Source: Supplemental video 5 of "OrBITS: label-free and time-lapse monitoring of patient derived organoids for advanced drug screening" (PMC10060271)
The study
The authors develop image analysis software, OrBITS, in which a convolutional neural network finds organoids in brightfield images without a fluorescent live-cell label. They test it on patient-derived organoids and cancer cell lines in several culture formats.

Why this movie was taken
It is an example of the software applied to organoids embedded in extracellular matrix domes, a routine culture format. The organoids are cystic, from a human pancreatic ductal adenocarcinoma (line PDAC_060, KRAS mutant). No drug treatment is stated. The top row has four brightfield fields; how they differ is not stated. Coloured overlays are the software's masks, not fluorescence; different colours mark objects segmented separately. Under each field a graph plots "Total Area" (×10^4, area unit not printed); the vertical scales differ slightly between graphs. Images were taken every 2 h with a 2x objective. The horizontal axis has no unit and may count images rather than hours. No scale bar.

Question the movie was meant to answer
Can organoids in a matrix dome be masked from brightfield images over time, and what happens to their total masked area?

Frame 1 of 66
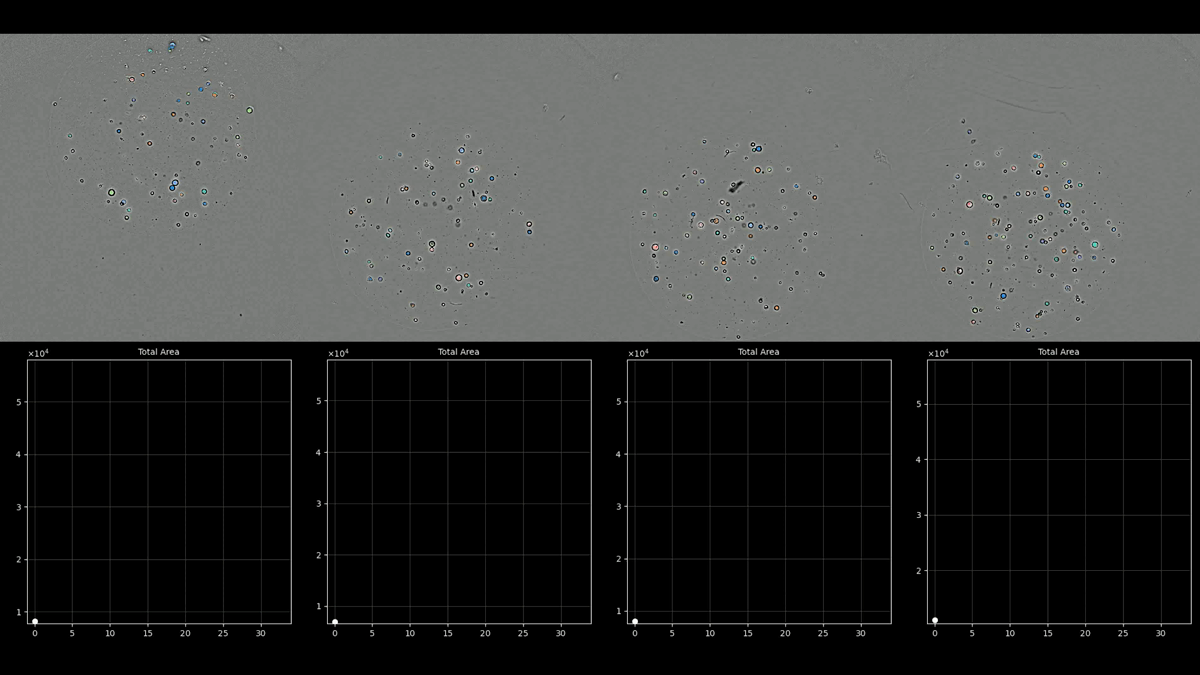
Each dome holds human pancreatic ductal cancer cells growing as cystic organoids: in this format, a polarised epithelium typically surrounds a fluid-filled lumen. Matrix contact on the outer, basal side supports survival and orientation, while junctions seal the cells so that ions pumped inward draw water after them. A cyst therefore enlarges in two ways, by division in its wall, which mutant KRAS helps drive through MAPK and PI3K signalling, and by fluid pressure stretching that wall. These mechanisms come from other work; brightfield shows only outlines, so masked area cannot separate new cells from swelling.

At the start the organoids are small and mostly well separated, scattered through a roughly round patch in each field that probably marks the dome. Many are compact spheres with a dark rim and a brighter centre, which could be an early lumen or simply refraction by a round body. Tiny specks among them may be single cells, fragments or debris. The fourth field is the most crowded and starts with the largest masked area, about 1.1 × 10^4 against 0.7–0.8 × 10^4 in the others. Only some objects carry visible masks, so area may rise both as organoids grow and as more are detected. With no drug stated, the movie follows whether this population expands.

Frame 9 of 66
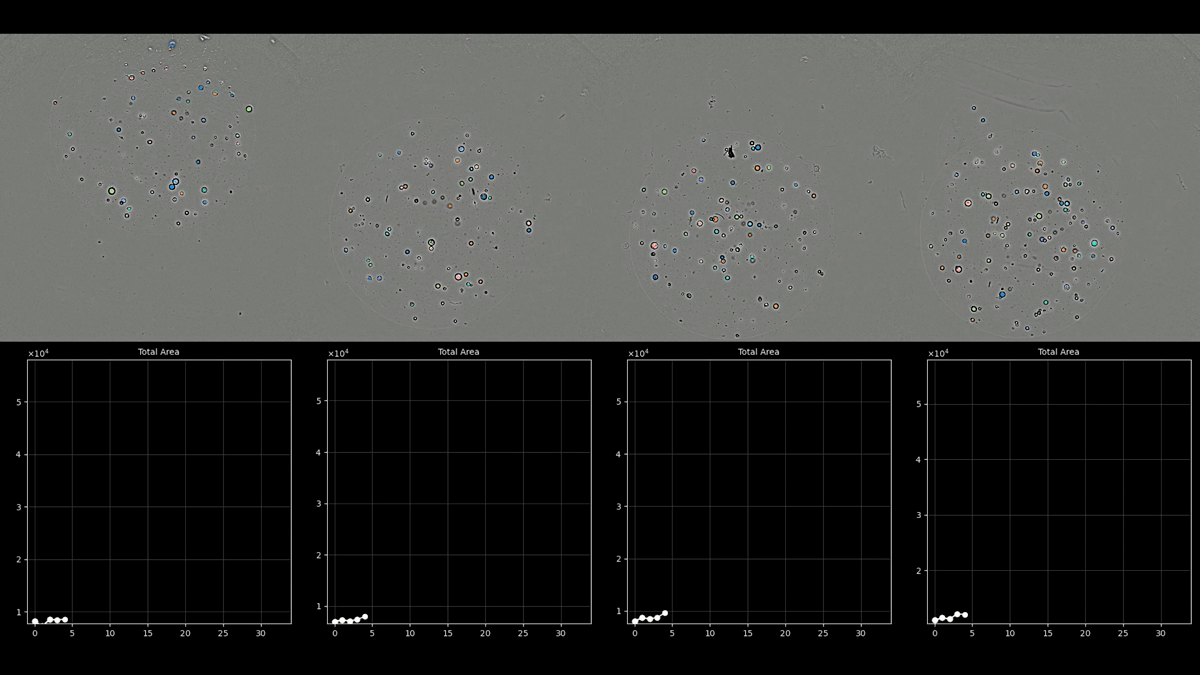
The organoids stay anchored and are enlarging only slightly. Individual cysts and close pairs can be followed in the same places, as expected for epithelium held in a gel rather than floating or migrating. A faint circular boundary around the groups supports reading each patch as a dome.

Each new image adds one point to the graphs, so about 8 h have passed. Total masked area has edged up in all four fields, most clearly in the third (about 0.8 to nearly 1.0 × 10^4) and least in the first. The first field's early drop below the plotted range comes when a ring-like object near the dome's edge loses its mask for one image, so it is not organoid loss.

The larger cysts have typically widened by only about 3%, or roughly 7% in outline area, while several masks come and go, so part of the rise reflects detection. This is less time than a typical division cycle for such cells, so little wall growth is expected yet; some lumens may be starting to take up fluid, but the outlines cannot show it. Nothing suggests widespread collapse or loss of organoids.

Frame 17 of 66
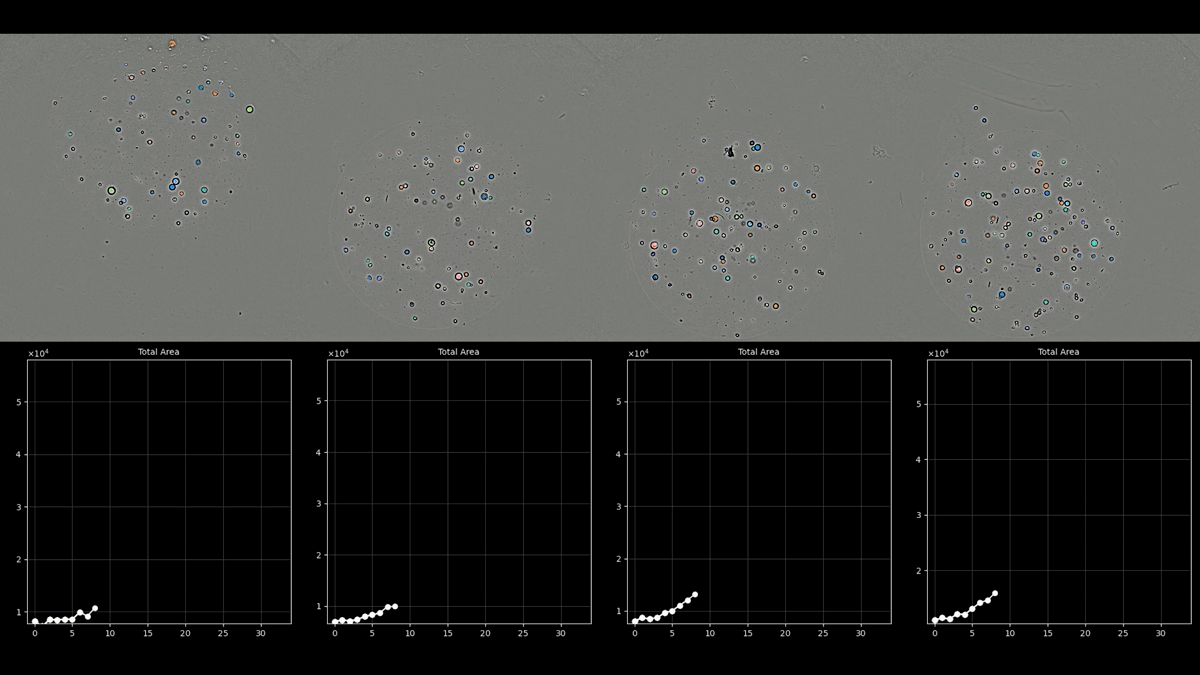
The organoid population is now expanding in every dome, and the rise is stronger, most clearly in the third and fourth fields. Total masked area there has climbed by about a third since the last note (to roughly 1.3 and 1.6 × 10^4), against about a quarter in the other two. If all of that were growth, each cyst would need to widen by about 15%. The larger cysts have typically widened by only about 7%, so true enlargement accounts for roughly half of the rise, and they stay in place.

Much of the remainder is recruitment, because more small organoids now carry masks: about 165 masked objects across the four domes, against about 140 before. They may be crossing the detection limit as they enlarge or their rims sharpen. The first field's brief dip coincides with loss, again for one image, of the mask on the ring-like object at the dome's upper edge, so it does not mean shrinkage.

By about 16 h some wall cells have probably divided, while fluid entry could be stretching the epithelium; outlines cannot separate the two.

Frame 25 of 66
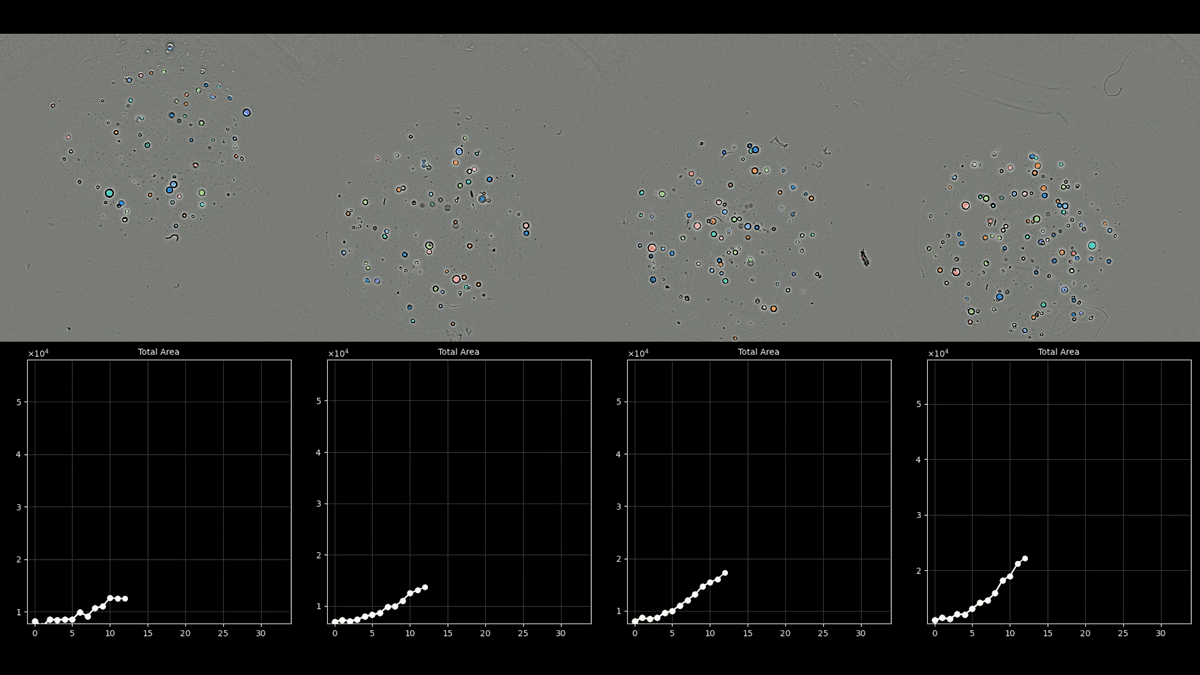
The organoids keep expanding, and in three of the four domes total masked area is now roughly double its starting value, or slightly more (about 1.4, 1.7 and 2.2 × 10^4 in the second to fourth fields). About 24 h have passed. Doubling by growth alone would make each cyst about 40% wider, but the larger cysts are typically only about 20% wider than near the start, some 7% of it gained since the last note.

In a hollow cyst with a wall one cell thick, that means wall area has risen by about half, which needs only about half the wall cells to have divided once, or fluid pressure to have stretched and thinned them. The rest comes from masking: about 200 objects are now masked, against 165 in the last note. Masks also fill mainly the bright interior inside the dark rim, which grows faster in proportion than the outline.

The first dome differs: its area rises to about 1.25 × 10^4, then stays flat over the last three points. The ring-like object at its edge and a small neighbour lose much or all of their masks during that pause, while the cysts remain in place without collapse, so the pause does not show arrested growth.

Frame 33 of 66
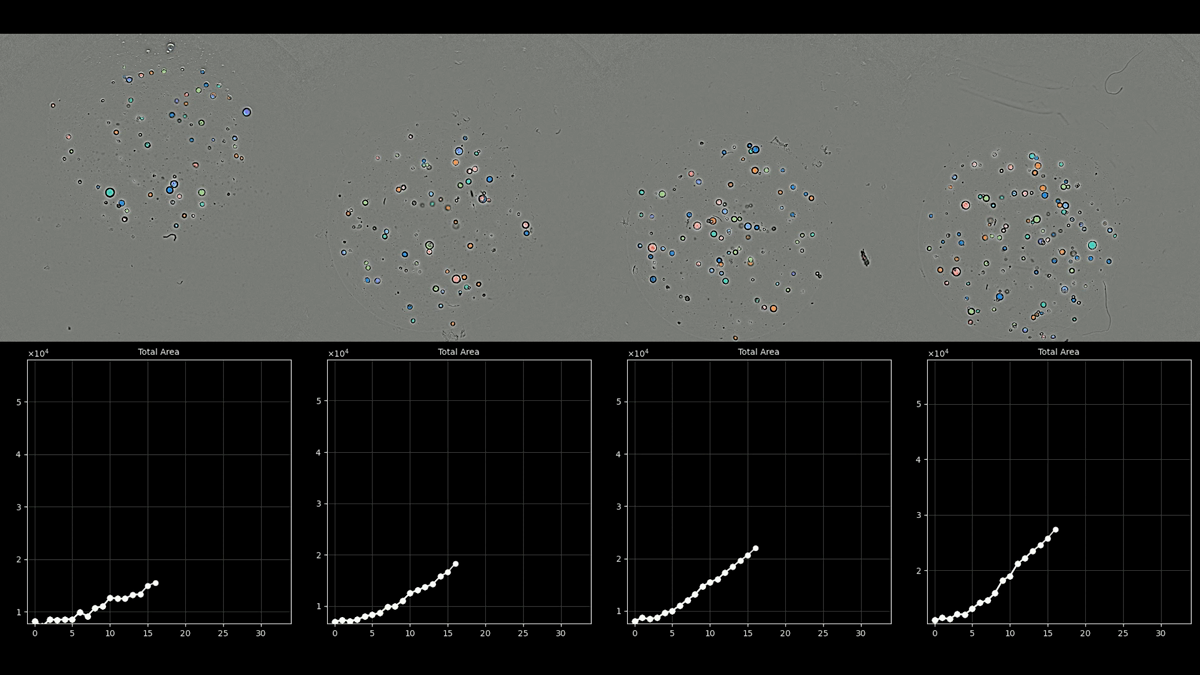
The organoids keep expanding in all four domes, and the first dome's pause has ended, which argues against lasting growth arrest there. Its masked area climbs to about 1.55 × 10^4, while the others reach roughly 1.8, 2.2 and 2.7 × 10^4, gains of about a quarter to a third. Cysts hold their positions in the gel, and the larger ones are typically about 8% wider than in the last note, with no sign of widespread collapse or fusion.

In the third and fourth domes the curves climb almost in a straight line, so proportional growth of the total is slowing (about 27% and 24% now, against roughly 31% and 39% over the previous interval). The cysts themselves are not slowing. Recruitment is: the number of masked objects rises by about 8%, after about 22% in the previous interval, leaving more of the rise to true enlargement.

Total area is now about 2.5 times or more its starting value in three domes. At the rate the cysts are widening, outline area would double in about 35 h, so wall cells would need to divide about once in that time, or less often if lumen swelling stretches them.

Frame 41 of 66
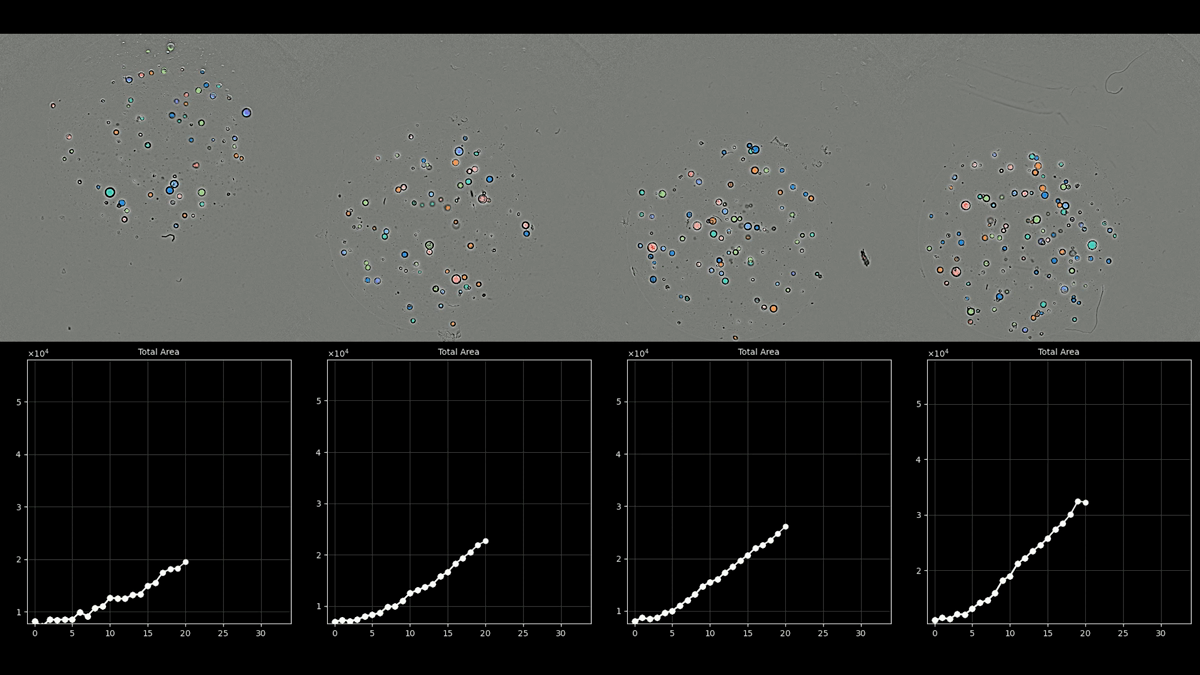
The organoids are still expanding in every dome, but proportional growth of the total is slowing further in the third and fourth. Masked area rises about 19% and 18% there (to roughly 2.6 and 3.2 × 10^4), against about a quarter in the first and second (to about 1.95 and 2.3 × 10^4). The larger cysts typically widen by about 5%, a little less than before, and fewer organoids are newly masked, so tapering recruitment explains part of the slowing. Wall tension, gel resistance or crowding could also restrain the cysts, but the outlines cannot separate these.

In the fourth dome a larger step is followed by a flat point. A pale cyst gains a full mask at the step and largely loses it at the next image while its outline remains, so this is masking rather than arrest.

Most cysts stay round, as expected for an epithelium around a pressurised lumen. One in the first dome, round at frame 17, has become two-lobed, possibly by uneven wall growth or an unmasked neighbour joining its outline. In other pancreatic organoids, fast division at low lumen pressure favours complex lumen shapes (PMC12807866), but one case cannot test that here.

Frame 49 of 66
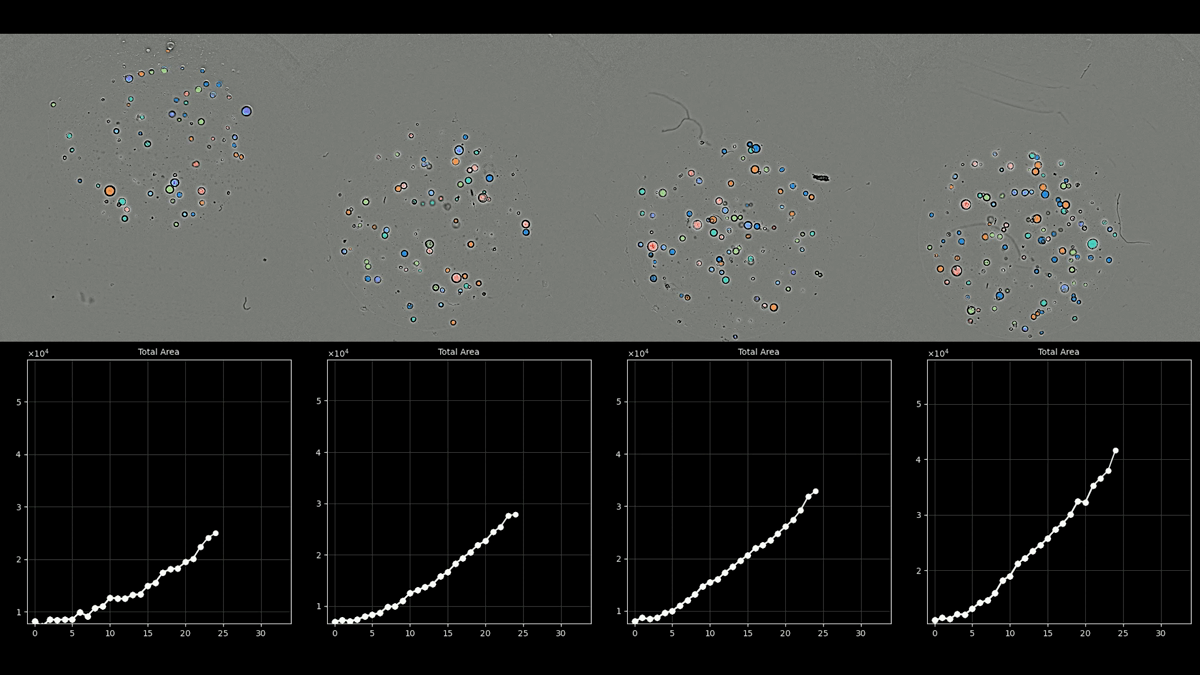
The organoids are now expanding faster in the third and fourth domes, so the slowing at frame 41 was temporary and gives little support to wall tension, gel resistance or crowding as lasting brakes. Masked area there rises about 26% and 29% (to roughly 3.3 and 4.15 × 10^4), against 28% and 23% in the first and second domes (to about 2.5 and 2.8 × 10^4). The larger cysts also widen more, typically by 7–8%, including one near the fourth dome's outer edge. That is about 16% in outline area, so masking still adds to the totals. Continued wall division and fluid pressure stretching the epithelium could both contribute; outlines cannot separate them.

The fourth dome's last step, about 9% between neighbouring points, is partly masks returning: the pale cyst, unmasked in the two images before, is masked again, and a large overlapping organoid gains a fuller mask. The second dome's last step is nearly flat, too brief to indicate arrest.

Dark flecks now show inside a few larger cysts. They may be shed or dead cells, which other pancreas-derived organoids collect in the lumen (PMC7903752), or small organoids lying above or below. The cysts stay anchored without widespread collapse.

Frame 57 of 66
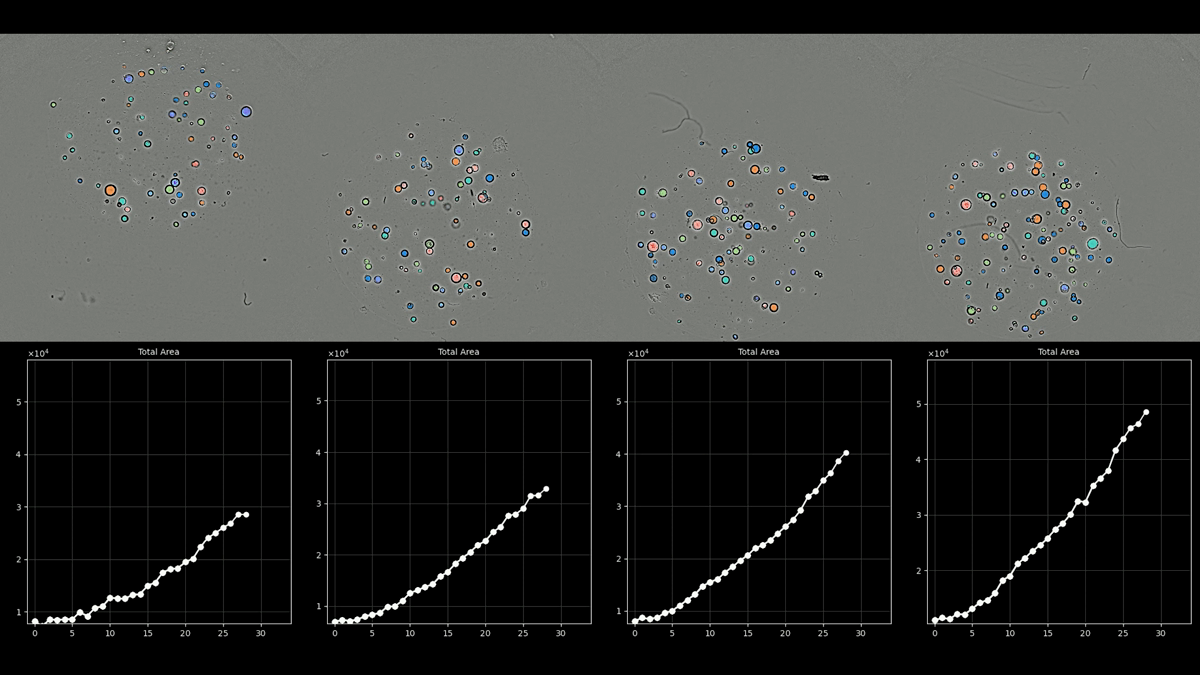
The organoids are still expanding in all four domes, but proportional growth of the total has slowed again: masked area rises about 14%, 18%, 22% and 17% from the first to the fourth dome (to roughly 2.85, 3.3, 4.0 and 4.85 × 10^4). At these rates total area would double in about 28–42 h. The larger cysts typically widen by about 6%, or 13% in outline area, close to their earlier pace, and few organoids are newly masked, so enlargement of existing cysts now accounts for most of the rise.

Falling percentages do not by themselves show a growth brake. Larger cysts widening at a constant radial rate gain a smaller fraction of their area each hour, and the second and third domes fit this. The first and fourth fall further, though a flat final point and an abrupt earlier step exaggerate their slowdowns. The fourth dome's earlier jump has not reversed: the pale cyst whose mask returned then still carries it.

Total area is now about 3.5–5 times its starting value, through cyst enlargement and added detection; wall division and lumen filling probably both drive the enlargement. The cysts stay anchored with intact outlines, and the second dome's earlier pause has ended.

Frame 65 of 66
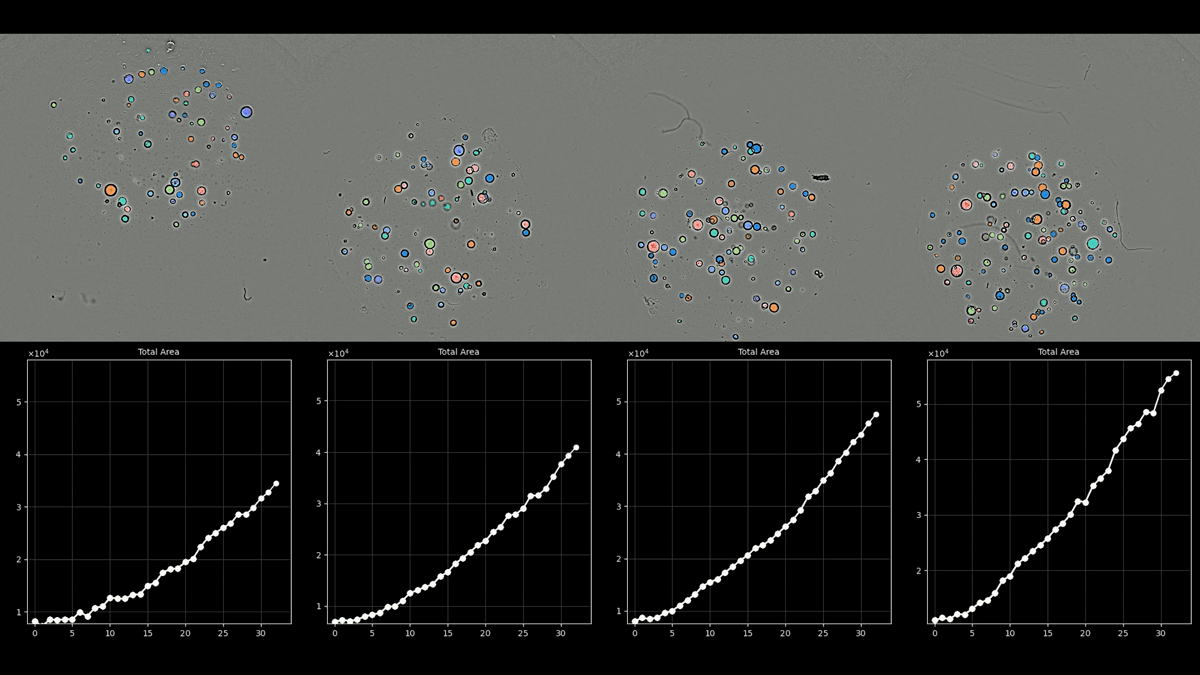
The organoids are still expanding in all four domes at the end of the movie, with no sign of a shared plateau. Masked area rises about 21%, 24%, 18% and 15% from the first to the fourth dome (to roughly 3.45, 4.1, 4.75 and 5.55 × 10^4). The first dome has recovered, so its slowdown at frame 57 was not lasting. In the fourth, a flat point is followed by an 8% jump because two large organoids lose their masks for one image and regain them, while their outlines stay in place.

The third and fourth domes add about the same area per interval as before, so their percentages fall without growth stopping. Crowding or nutrient supply could contribute, but nothing here tests that.

Over 64 h total area has grown about four- to sixfold. Individual cysts explain less than that: the larger ones are typically 1.65 times wider (most between 1.45 and 1.95), or about 2.7 times larger in outline. If wall cells kept their shape, that needs about one and a half rounds of division; lumen filling that stretches them would need fewer. Organoids masked from the start hold about 70% of the final masked area, and later-masked ones the rest. Cysts keep their places and intact rims, without widespread collapse or fusion.

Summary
The pancreatic cancer organoids grow as cysts held in a matrix gel. In such cysts, a polarised epithelium typically encloses a lumen. Wall cells divide, helped by mutant KRAS signalling, while ion pumping draws in water and stretches the wall; these mechanisms are known from other work. The movie covers about 64 h. For roughly the first 10 h, total masked area rose little. It then climbed in all four domes, roughly doubling its starting value by about 24 h in three of them and later in the first. By 64 h it had risen from 0.7–1.1 × 10^4 to about 3.45, 4.1, 4.75 and 5.55 × 10^4, a four- to sixfold gain. Short pauses and dips recovered, and no dome reached a plateau. Individual cysts grew less than the totals suggest: the larger ones typically became 1.65 times wider, at a fairly steady 5–8% per 8 h after the start, and so about 2.7 times larger in outline. They stayed in place, without widespread collapse or fusion. The rest of the gain came from newly masked organoids and from masks filling more of each cyst.

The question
The movie answers it partly. Organoids in a dome can be masked repeatedly from brightfield images: frames 17, 33, 49 and 65 show masks on many of the same cysts, including close neighbours kept separate. Total masked area rises four- to sixfold in every field, and that trend is clear. About 120 objects carry visible masks at first and about 270 at the end, and organoids masked from the start hold roughly 70% of the final masked area. Most of the rise is therefore enlargement, with a substantial part from detection. Accuracy is not shown, because there is no manual or fluorescent reference. Many small objects lack visible masks in frame 1, and in frame 65 some small ones and a few large pale cysts still do. Masks that vanish and return on single objects help explain the first field's early dips and the fourth field's abrupt steps (frames 39–49 and 57–61). Each new image adds one point, so the horizontal axis counts images 2 h apart; the area unit remains unstated.

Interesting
First, expansion follows an early lag of about five points in all domes (frame 17 graphs). The larger cysts also widened slowly then, about 3% in 6 h, so the lag may be partly real, though masking also changed. Cells may be recovering from passage or establishing lumens. Tracking individual cysts with a nuclear reporter and a cell-cycle marker would test this.

Second, cysts in the same dome end at very different sizes (frames 1 and 65), but this mostly continues their starting differences. Growth relative to starting size varies less, typically 1.3- to 1.9-fold in width, depends only weakly on starting size, and shows no relation to distance from the dome's centre. Position therefore gives no sign of a nutrient or gel-thickness effect, although depth cannot be judged. One cyst in the first dome became two-lobed and a few gained dark inclusions, so not all stayed simple spheres. Higher magnification would show whether the inclusions are dead cells in the lumen.

Third, total area in the first dome expands about fourfold, in the second and third nearly sixfold, despite similar starting areas. Tracked cysts in all domes widened alike, about 1.6-fold, so the gap probably lies more in which organoids, and how much of each, were masked than in growth. It rests on single fields; replicate domes with manual outlines and ATP or DNA measurements would test it. Blocking CFTR-dependent secretion or division separately could show which drives enlargement.

